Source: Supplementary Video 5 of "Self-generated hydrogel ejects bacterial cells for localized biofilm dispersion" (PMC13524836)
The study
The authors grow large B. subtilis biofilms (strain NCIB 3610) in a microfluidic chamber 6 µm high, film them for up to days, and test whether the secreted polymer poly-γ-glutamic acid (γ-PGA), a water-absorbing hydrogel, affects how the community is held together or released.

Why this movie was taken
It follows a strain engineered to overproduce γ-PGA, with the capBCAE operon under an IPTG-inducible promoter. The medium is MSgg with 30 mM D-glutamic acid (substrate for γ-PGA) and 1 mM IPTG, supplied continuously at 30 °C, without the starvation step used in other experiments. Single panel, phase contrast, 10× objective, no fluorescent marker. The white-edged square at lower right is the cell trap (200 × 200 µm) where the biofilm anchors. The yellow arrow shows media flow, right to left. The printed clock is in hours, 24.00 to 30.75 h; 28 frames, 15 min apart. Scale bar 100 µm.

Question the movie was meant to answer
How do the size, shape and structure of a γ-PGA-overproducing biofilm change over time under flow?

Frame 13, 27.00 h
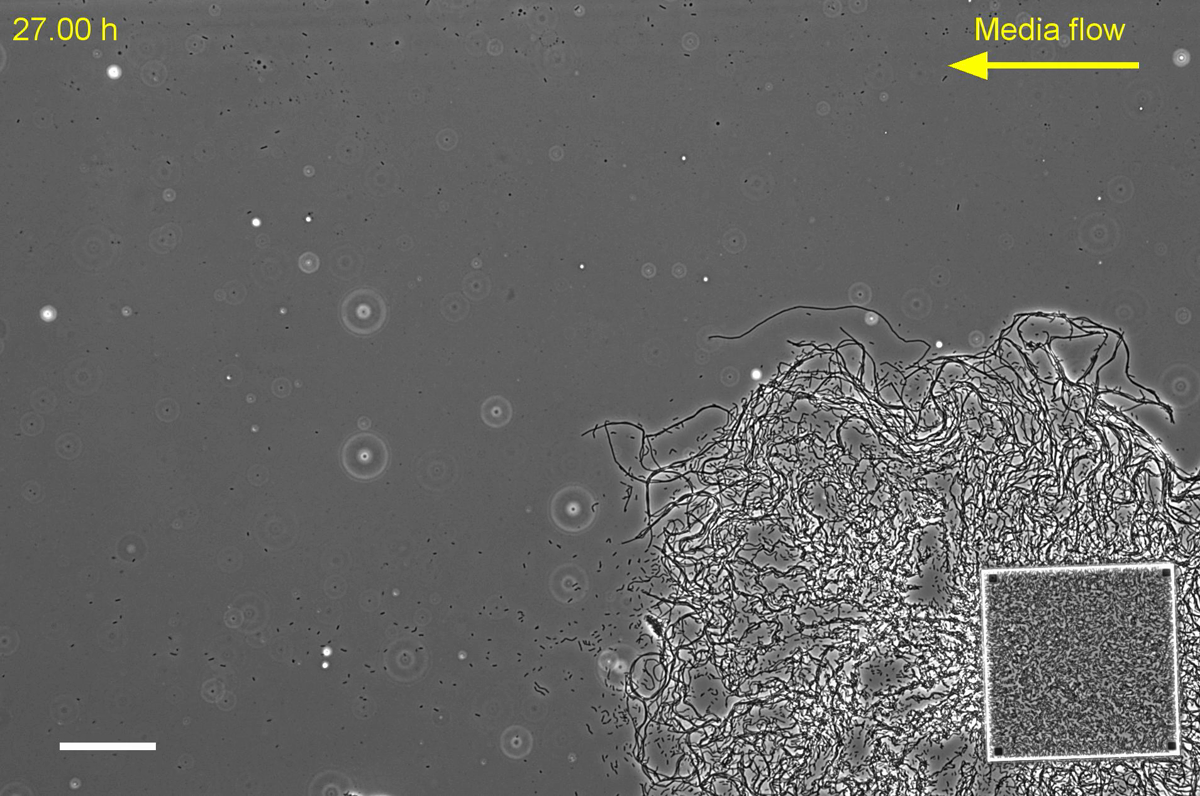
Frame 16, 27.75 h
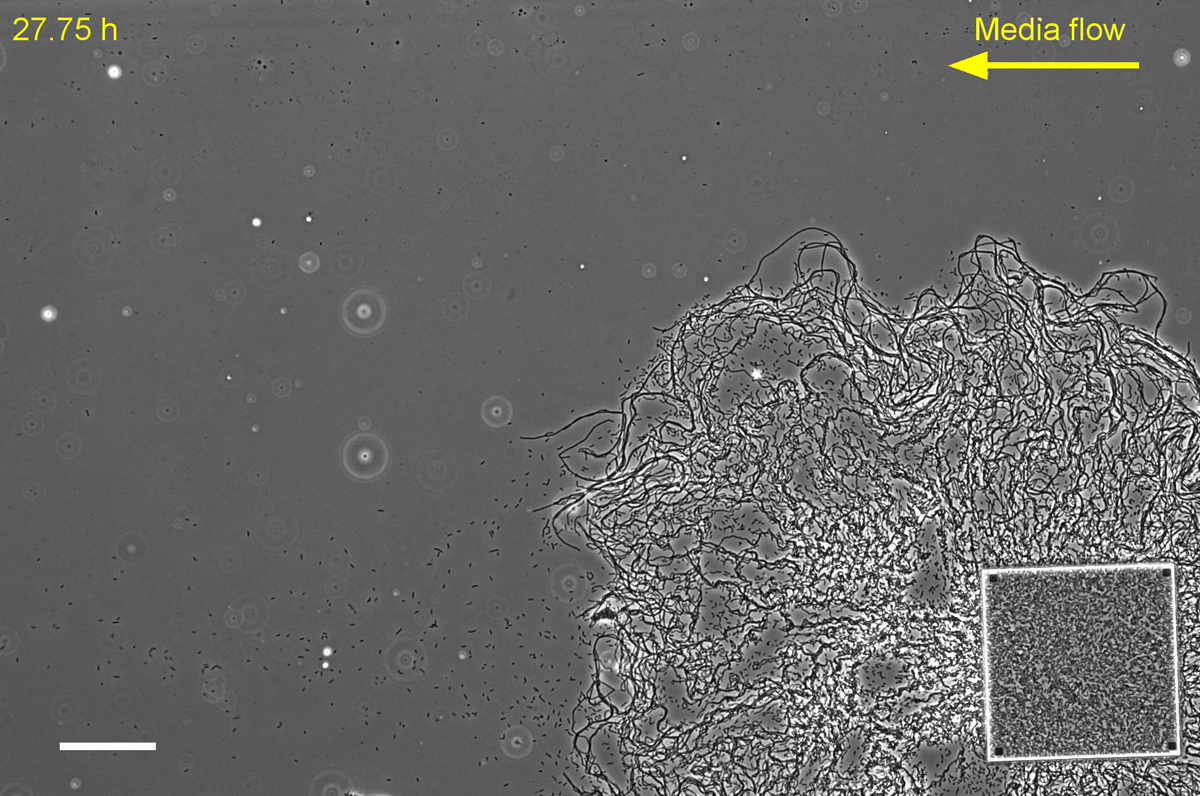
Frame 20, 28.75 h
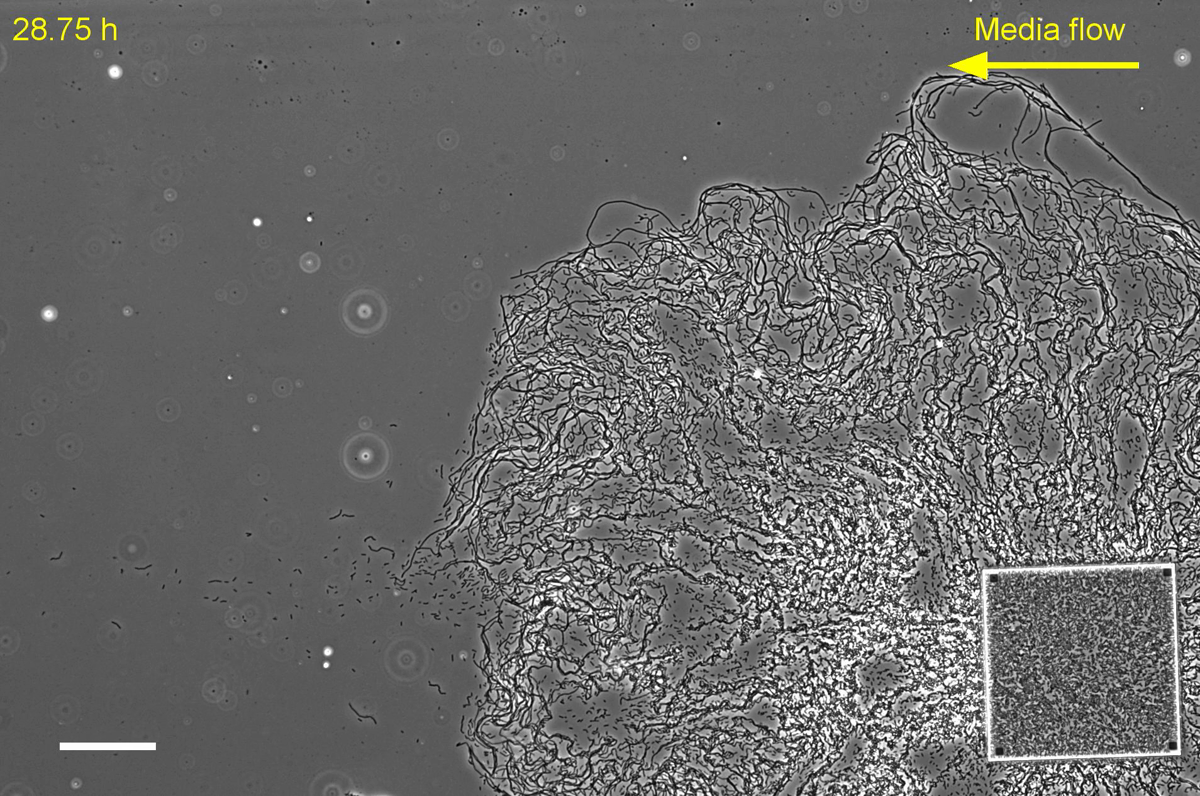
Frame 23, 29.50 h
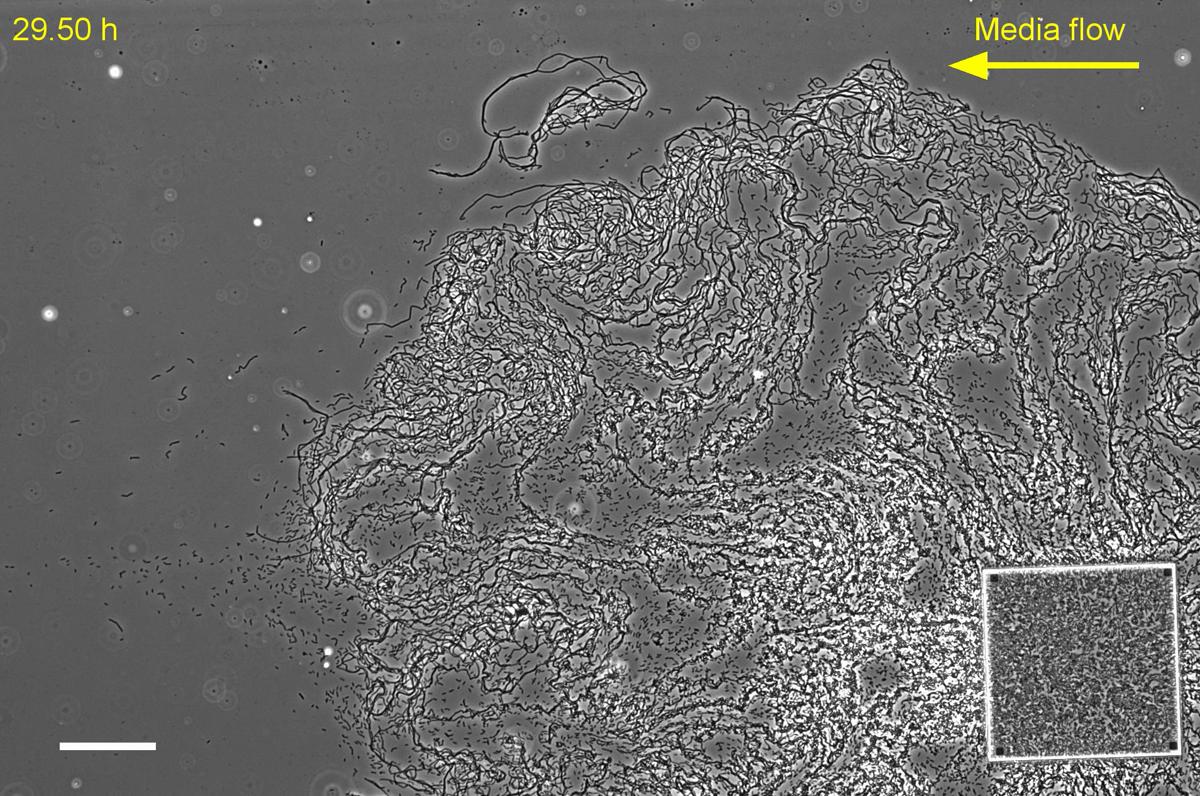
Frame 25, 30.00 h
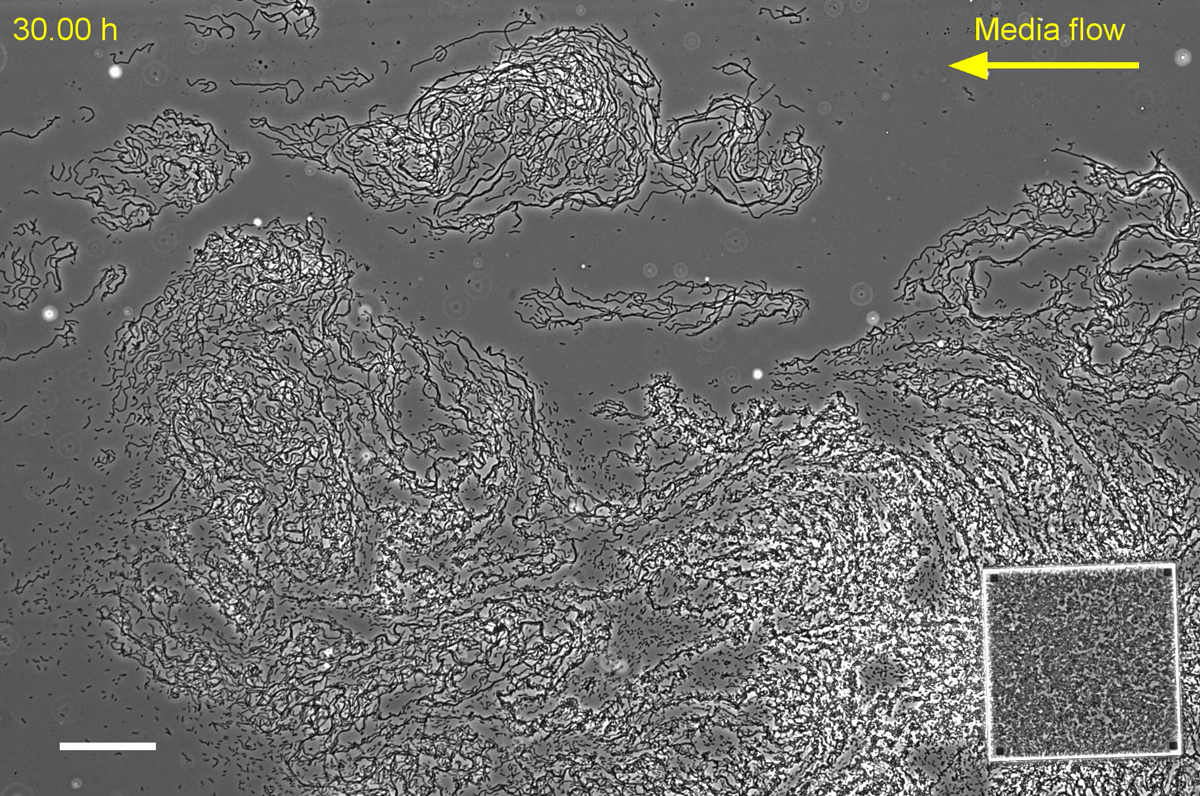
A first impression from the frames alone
A roughly 40 µm cavity keeps its place, size and sparse cell content for over 4 h while the colony multiplies around it. Seen: this opening, dotted with short cells, is recognisable from about 26.25 h to 30.75 h, stays within a few micrometres of one spot and neither fills nor grows much. Over the same time the colony goes through more than two area doublings. Inference: if its cells were trapped and dividing at the colony rate, it should hold several times more cells by the end. They must therefore be arrested, leaving or exchanging, or something must exclude cells. A surface-bound gel plug, a chamber defect, or a steady niche of separated, possibly motile cells would each fit. The notes record that it stays in place but not the missing filling.

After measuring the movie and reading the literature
Loose-cell pockets persist because the biofilm core stops moving
In one biofilm, three sparsely populated holes stay put near the anchor because the tissue around them has stopped moving, while the cells inside keep changing position and at least one hole slowly becomes more crowded.

Three tests this finding needs could not be run: seconds-scale filming to tell swimming from diffusion, a γ-PGA stain, and a matched unstarved wild type. What follows comes from one biofilm.

The hole is real. About 100 µm downstream of the trap a sparse patch opens at about 25 h, earlier than reported. It moves nearly 30 µm downstream with the expanding tissue, stops at about 27 h and stays within 3 px to the end. That argues strongly against a chamber defect.

It stays because the tissue around it stops. Local areal expansion falls from 0.4-0.8 per hour to about zero by 27.75 h, while tissue farther out still moves. The static zone then spreads to about 250 µm from the trap. The first reader compared the cavity with whole-colony growth, but lateral growth no longer happens there, so the expected several-fold increase in cells does not follow. The core does brighten, so thickening or division may continue.

Is it filling? One count goes from about 11 to 16 cells in a fixed disc, then back to 12-13; another gives flat density. The hole narrows from about 38 to 23 µm with fixed brightness cuts, but hardly at all with a cut scaled to nearby tissue. Slight crowding is likely; closure is not shown.

The stronger contrast is motion. In 3 of 3 voids with static surroundings, in each of three epochs, contents correlate at 0.17-0.50 between frames against 0.69-0.86 in the ring. Six of six static specks give 0.92-0.99, so sparseness is not the reason. Cells inside therefore change position within 15 minutes. Against a simple reading, the main cavity rises to 0.40-0.50 late, so some contents may settle, and one packed-tissue disc was only moderately stable. The remaining voids sit in moving tissue and cannot test this.

The two wild-type movies show static tissue and moving rivers without such pockets, but both are starved and later-stage.

The source paper already reports voids in this strain, attributes them to γ-PGA swelling and measures their extent. I found no history of a single void or its contents in the text; figure images were unavailable and the second supplement has no readable text. The nearest outside work shows γ-PGA drawing fluid into colonies on agar, where cells swim until a solid front stops them. Peripheral expansion around a nutrient-poor interior is also known.

Verdict: a real but mostly ordinary structure whose persistence follows from a static core. What is left as new is small: loose cells within static walls, seen three times in one biofilm, cause untested.

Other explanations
1. Chamber bump or roof contact: about 3%. The void arises in expanding tissue, moves nearly 30 µm and stops with it.
2. Surface-bound gel plug as anchor: about 10%. Early drift argues against; later attachment is not excluded but unneeded.
3. Cells stuck in the void: about 15%. Correlations of 0.1-0.25 to frame 20 against 0.92-0.99 for static specks argue against it early; late values of 0.4-0.5 allow part of it. Growth-arrested but floating cells remain fully possible.
4. Dividing cells with loss through gaps: about 30%, compatible with the best explanation; no exit is resolved.
5. Swollen gel excluding matrix: about 35% as an added ingredient. The paper links voids to γ-PGA; not stained here.
6. Optical artefact: about 2% for the cavity itself; its apparent shrinkage depends on brightness cuts.
Rivals 3-5 can overlap, so these do not sum to one.

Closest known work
Nearest: PMC13524836 (source, opened): same strain, voids attributed to γ-PGA. Left as new: the history of a void, static surroundings, and unstable contents in 3 of 3 static-ring voids of one biofilm.

PMC9759580 (opened passages): γ-PGA draws fluid into B. subtilis NCIB 3610 colonies on agar, giving a transient zone of swimming cells that stops as a solid front advances. Same: γ-PGA, loose mobile cells beside solid matrix, late arrest. Differs: agar colony front, seconds-scale imaging proving motility, no enclosed pockets under flow.

PMC10746223 (opened passages): central voids in Pseudomonas microcolonies as cells evacuate. Same: interior voids under flow. Differs: species, cause.

PMC12694845 (opened passages): B. subtilis flow-cell biofilms are nutrient-poor inside and expand mostly at the exterior. Fits a non-expanding core; no voids.

PMC9273218 (abstract only): bacilli swimming in biofilm matrix; different setting.

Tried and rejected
Drift as the reason for the fixed place: about 2.5 px over the movie. Fixed from the start: rejected by tracking. Firm claim that the void fills: rejected, since a relative brightness cut removes most shrinkage and two counts disagree. Mobile-footprint area as a size measure: confounded by rising ring correlation. A first correlation control box missed its bead and was replaced by six static specks. Low correlation as a mere effect of sparse contents: rejected by those specks. Wild-type dim regions: mostly as static as their surroundings, for example 0.87 against 0.86, though two smaller values (0.32 against 0.40 and 0.28 against 0.48) occur; these are packed or edge texture, not sparse voids.

